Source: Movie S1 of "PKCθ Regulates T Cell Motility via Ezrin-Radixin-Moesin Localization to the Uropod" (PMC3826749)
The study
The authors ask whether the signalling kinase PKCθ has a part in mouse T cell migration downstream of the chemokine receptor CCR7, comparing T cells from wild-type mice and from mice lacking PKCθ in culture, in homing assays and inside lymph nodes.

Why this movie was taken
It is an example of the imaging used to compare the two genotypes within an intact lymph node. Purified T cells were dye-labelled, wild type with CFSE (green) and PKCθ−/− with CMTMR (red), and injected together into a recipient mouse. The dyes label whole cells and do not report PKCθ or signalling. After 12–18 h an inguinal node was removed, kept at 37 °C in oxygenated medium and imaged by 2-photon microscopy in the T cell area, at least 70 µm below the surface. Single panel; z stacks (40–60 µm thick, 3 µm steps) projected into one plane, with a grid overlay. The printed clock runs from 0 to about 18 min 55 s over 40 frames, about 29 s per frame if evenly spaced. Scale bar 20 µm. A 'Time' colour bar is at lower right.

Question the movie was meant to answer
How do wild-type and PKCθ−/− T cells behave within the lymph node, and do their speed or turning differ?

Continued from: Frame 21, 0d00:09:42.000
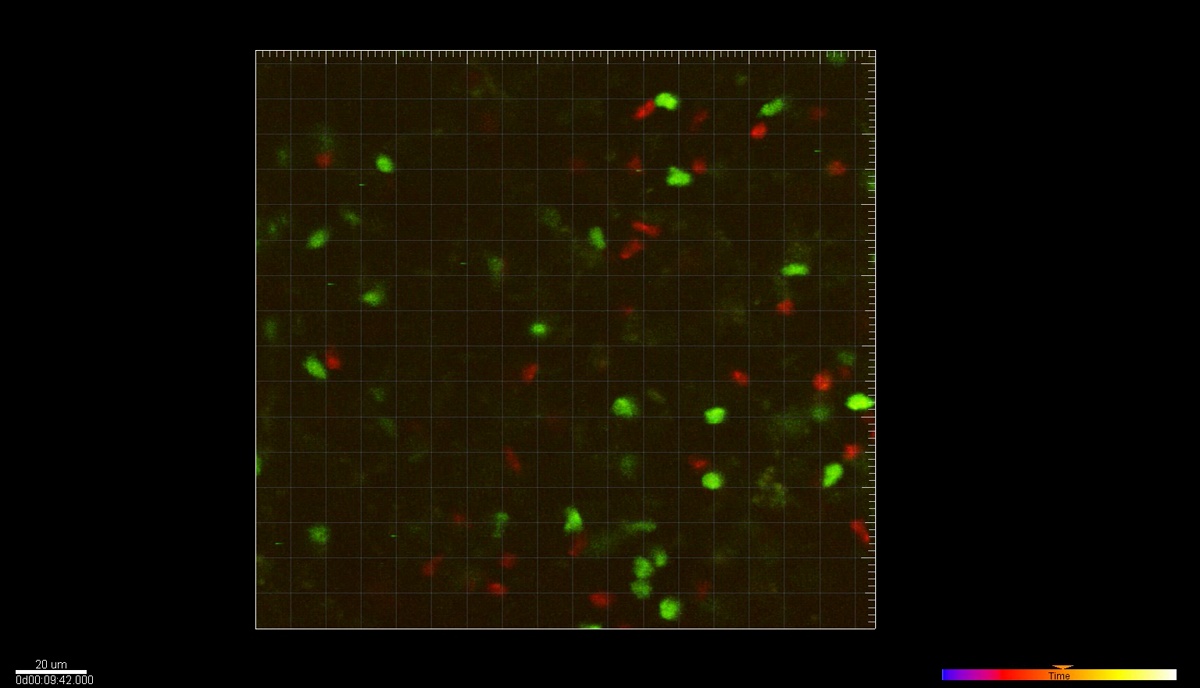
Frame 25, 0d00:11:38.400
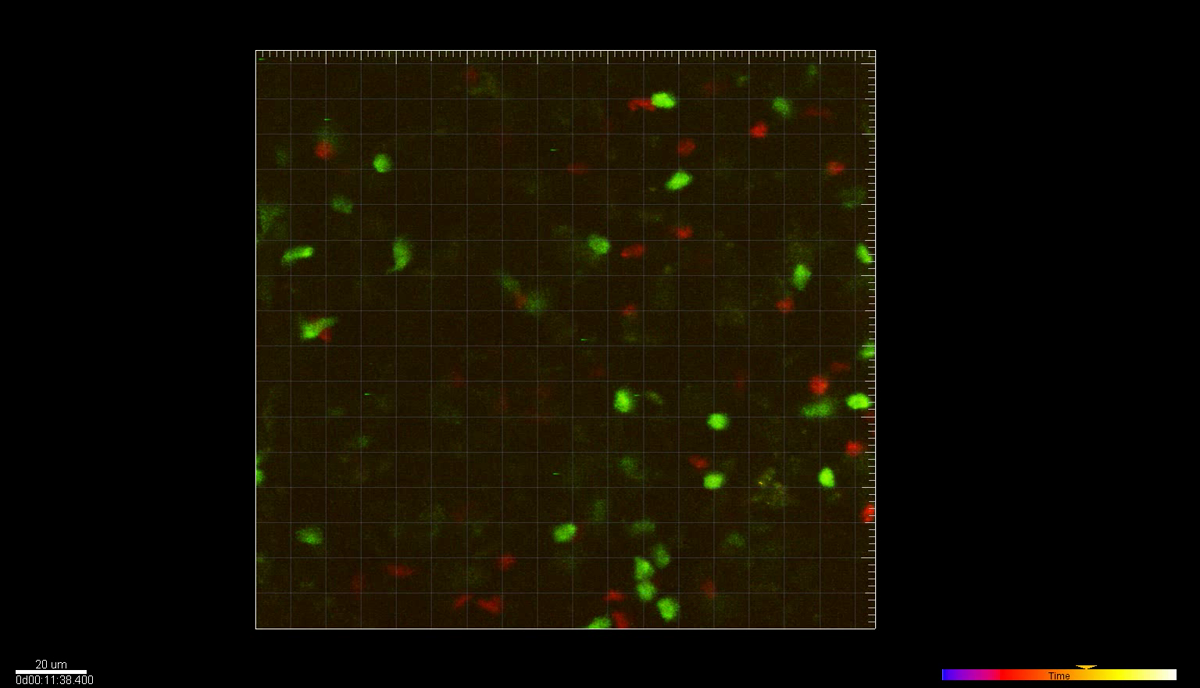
T cells of both genotypes keep crawling, and one wild-type cell shows how the cell body follows its front. It first sends a dim extension ahead of a bright rear; within the next half minute the bulk shifts into that extension, leaving a tapered tail that is probably a uropod. It covers about 14 µm in 116 s, curving as it goes.

A neighbouring wild-type and PKCθ−/− pair travels side by side for roughly 8–11 µm, until the wild-type cell bends across the mutant. They may share a stromal path or touch, but projection cannot decide.

Two adjacent mutants differ: one moves about 11 µm while the other barely advances. Another mutant travels about 9–10 µm, stretching along its path. Two central PKCθ−/− cells fade progressively and a wild-type cell dims within 29 s, probably through movement in depth, so visible tracks are incomplete for both genotypes. Compact wild-type cells and several mutants remain nearly fixed.

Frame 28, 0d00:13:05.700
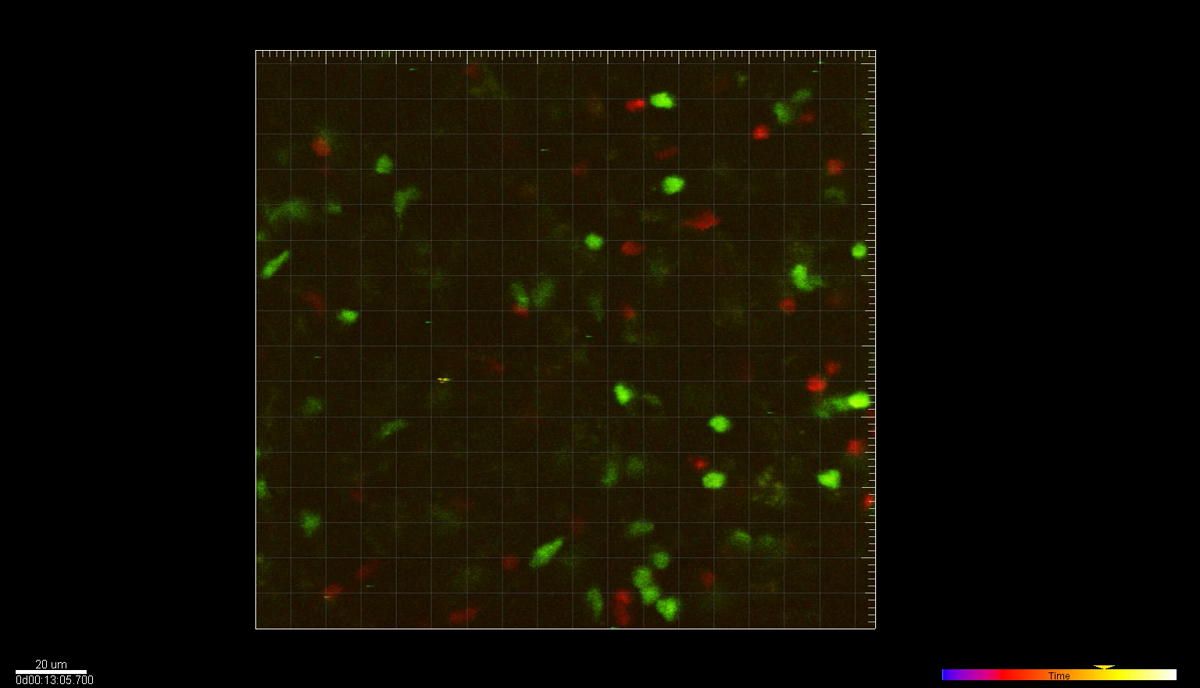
T cells of both genotypes keep crawling, and the side-by-side wild-type and PKCθ−/− pair now parts. The wild-type cell leads with the mutant near its tapered rear, advances about 9 µm, then compacts as its rear catches up; the mutant turns away on a different heading. Sharing a path was therefore temporary, not a lasting attachment.

One wild-type cell covers about 16 µm in 87 s, near 11 µm/min, at an even pace with a thin tail trailing, probably a uropod. Stable front–rear polarity would explain such persistence. Another wild-type cell moves about 8 µm and stretches from a compact shape to roughly 11 µm.

A PKCθ−/− cell shifts about 6 µm, mostly later, elongating as it goes, and another travels roughly 8 µm near the lower edge. The fastest clear track here is wild-type, but a mutant matched this pace earlier. A faint wild-type cell brightens as it moves, probably through a change in depth. The compact wild-type cells stay arrested.

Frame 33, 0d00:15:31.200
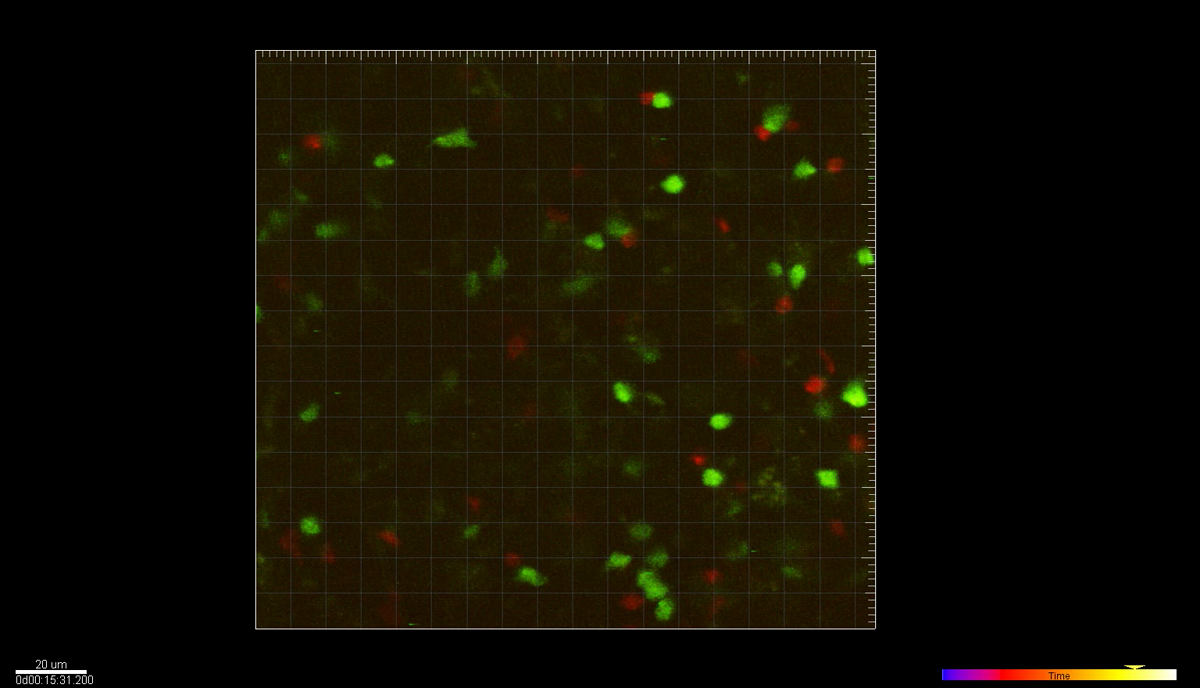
T cells of both genotypes still mix steady crawling with stop-and-turn. A wild-type cell covers about 21 µm in 145 s, near 9 µm/min, repeatedly swinging its long axis as it travels; its front is probably being rebuilt on the move, so turning need not mean stopping. Another wild-type cell travels about 7 µm in the first minute, compacts and stalls, then re-extends along a different axis.

Two faint PKCθ−/− cells move in roughly the same direction for about 12 and 18 µm, so sustained travel also occurs without PKCθ. Another mutant draws in its rear and then stalls. The mutant that met an arrested wild-type cell at 9:42 is still beside it: its stretched body shortens and draws in by 3–4 µm until the two overlap. This pairing has now outlasted the brief crossings seen elsewhere, though contact remains unproven.

A dimmer wild-type cell passes across a brighter, nearly stationary one and emerges on the other side, about 11 µm from its start. An elongated wild-type cell crawls out of the field, showing that the recording cuts some tracks short. Compact wild-type cells remain arrested.

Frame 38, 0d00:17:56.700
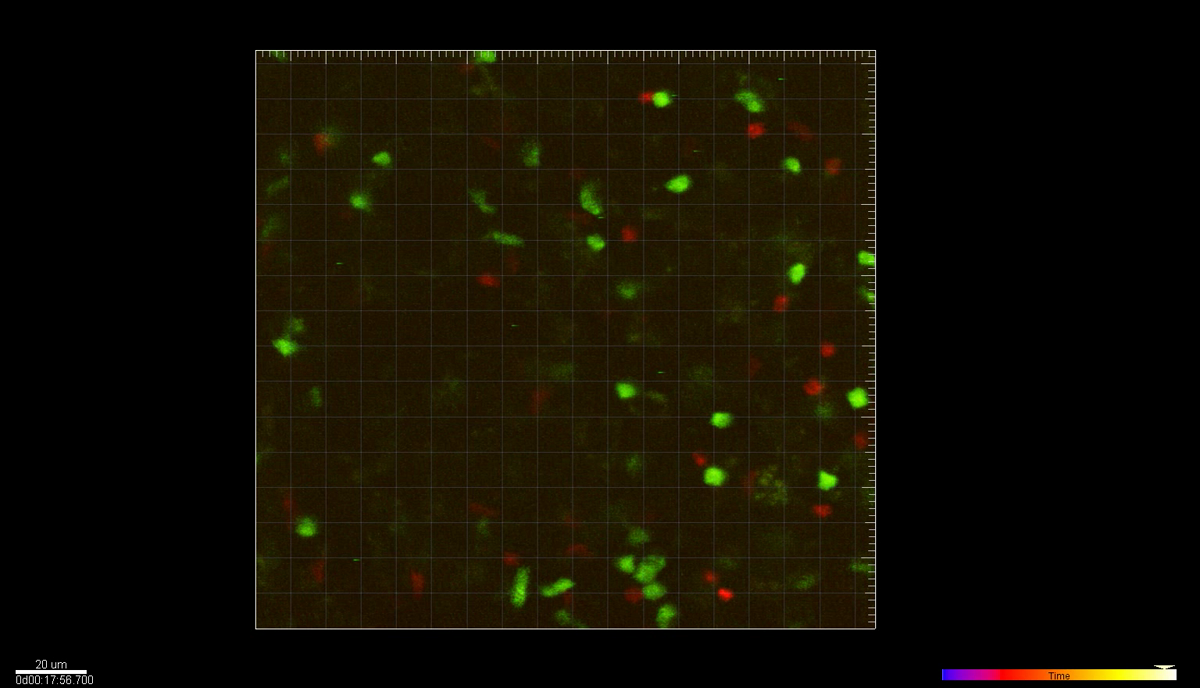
T cells of both genotypes still run, compact and turn. One wild-type cell covers about 22 µm in 145 s, fastest in the first minute, then rounds up and changes heading. Another crawls about 12 µm, mostly while stretched, then contracts and stalls. A wild-type cell leaves a nearly stationary mutant and zigzags about 11 µm, probably reorienting its leading edge.

A PKCθ−/− cell travels about 15 µm. A fainter one apparently covers about 20 µm along a curve, near 8 µm/min, but it first emerges from an overlap with another mutant and later overlaps a second, so its identity is less secure. Sustained crawling thus remains possible without PKCθ, while a third mutant shortens with little net travel.

A wild-type cell peels away from an arrested wild-type cell and leaves the field, so that bright body had included two overlapping cells. Other wild-type cells crawl in from the edges, so the sampled population keeps changing. The compact wild-type cells remain arrested, two with mutants still alongside; lasting contact is possible but unproven.

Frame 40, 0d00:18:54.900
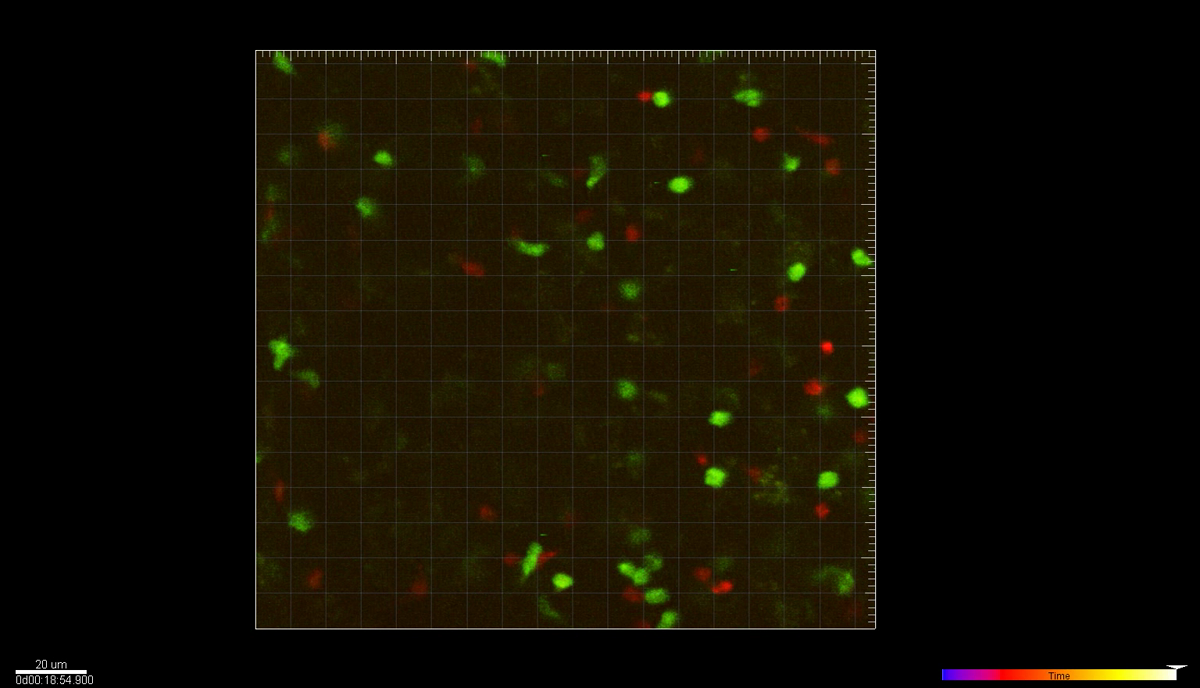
T cells of both genotypes are still running crawl cycles as the recording ends. One wild-type cell shortens from about 9 to 6 µm as its rear closes in, then stretches back to about 9 µm, gaining 8 µm overall; protrusion and contraction probably alternate within a minute. Another wild-type cell stays elongated and covers about 9 µm at an even pace, heading between two PKCθ−/− cells. One of these mutants stretches toward its path, travelling about 6 µm in the first half and only 2–3 µm once the two overlap, perhaps because of crowding. Another PKCθ−/− cell advances about 5 µm, mostly late.

A neighbouring wild-type cell rounds up almost in place. A PKCθ−/− cell fades, perhaps through movement in depth. Stationary mutants are also about a fifth to a half dimmer than in the first minutes, while stationary wild-type cells lose a fifth or less, so the CMTMR label is probably bleaching and faint mutants may drop out of view.

Several compact wild-type cells have stayed nearly fixed for almost 19 minutes. PKCθ is therefore not required for crawling, turning or repolarising here, but a modest difference in average speed or turning could exist and needs three-dimensional tracking of many cells.

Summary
T cells in the lymph node's T cell area scan by polarised crawling: a front protrudes, the rear contracts, and turns or pauses redirect the search. Other work links this motility to CCR7 ligands and stromal paths (PMC4755752), neither of which is visible here.

Both genotypes were intermingled at 0:00 and crawling within the first minute. By 3:53 cells were stretching and then pulling in their rears, and mixed pairs overlapped; one pair had separated by 4:51, each cell keeping its dye. In another, a moving wild-type cell turned compact by 5:49 and then stayed put. Between 6:47 and 8:15 a wild-type cell stretched to nearly 15 µm while passing a PKCθ−/− cell, then contracted and turned by 9:42. That mutant covered about 14 µm in 87 s. From 11:38 to 17:57 cells of both genotypes made sustained runs near 8–11 µm/min, but these were exceptions: over two-minute windows, about half of the tracked positions in either genotype advanced at under 1 µm/min. Motility is heterogeneous and asynchronous, with no obvious collective direction.

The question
The movie answers partly. PKCθ−/− T cells can polarise, crawl, turn and resume movement in the node, and their fastest runs (roughly 8–10 µm/min) overlap those of wild type (about 9–11). Linking visible cells in the projection gave median track speeds of about 2.8 µm/min for wild type (52 tracks) and 3.1 for mutant (42), with similar turning and no detectable difference. This is one field, linking loses fast and faint cells, and projection hides movement in depth. Dye is also confounded with genotype: stationary mutants dimmed by about a fifth to a half while stationary wild-type cells lost a fifth or less, so faint mutants drop out. In a much larger comparison of these genotypes, both speed and turning depended on dye; allowing for dye, mutants were only about 0.2 µm/min slower, with no clear turning difference (PMC4431811). One field could not resolve so small a defect. CCR7 dependence and PKCθ signalling were not tested.

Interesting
1. Several compact cells of both genotypes stay almost fixed for 19 minutes, yet at least one wild-type cell crawled before stopping, so arrest can be acquired and is not simply damage from before filming. From 9:42 a mutant stays beside one arrested wild-type cell to the end. Unlabelled dendritic cells may hold them. Arrest is clear; its cause is not. Labelled dendritic cells, a viability dye and calcium imaging would help.

2. Slow cells share a territory. In one half of the field tracks ran at about 4 µm/min in both genotypes; in the other, wild type ran at about 1.5 and mutants at about 2.3. Differences in brightness alone do not explain this. A core of three wild-type cells near the lower edge also persists from about 6:47 to the end while others come and go. Local stroma, dendritic cells or poor oxygenation in the explant could restrain both genotypes; confidence is moderate for the pattern, low for the cause. Stromal and dendritic cell reporters and repeat fields would test it.

3. Front advance and rear retraction are often separated by about 30 s, the sampling interval, while other cells glide evenly. Cells may switch between two crawling modes, perhaps under confinement. Confidence is moderate for the stepping, low for distinct modes. Faster volumetric imaging with F-actin and myosin reporters, plus ROCK inhibition, would test this.

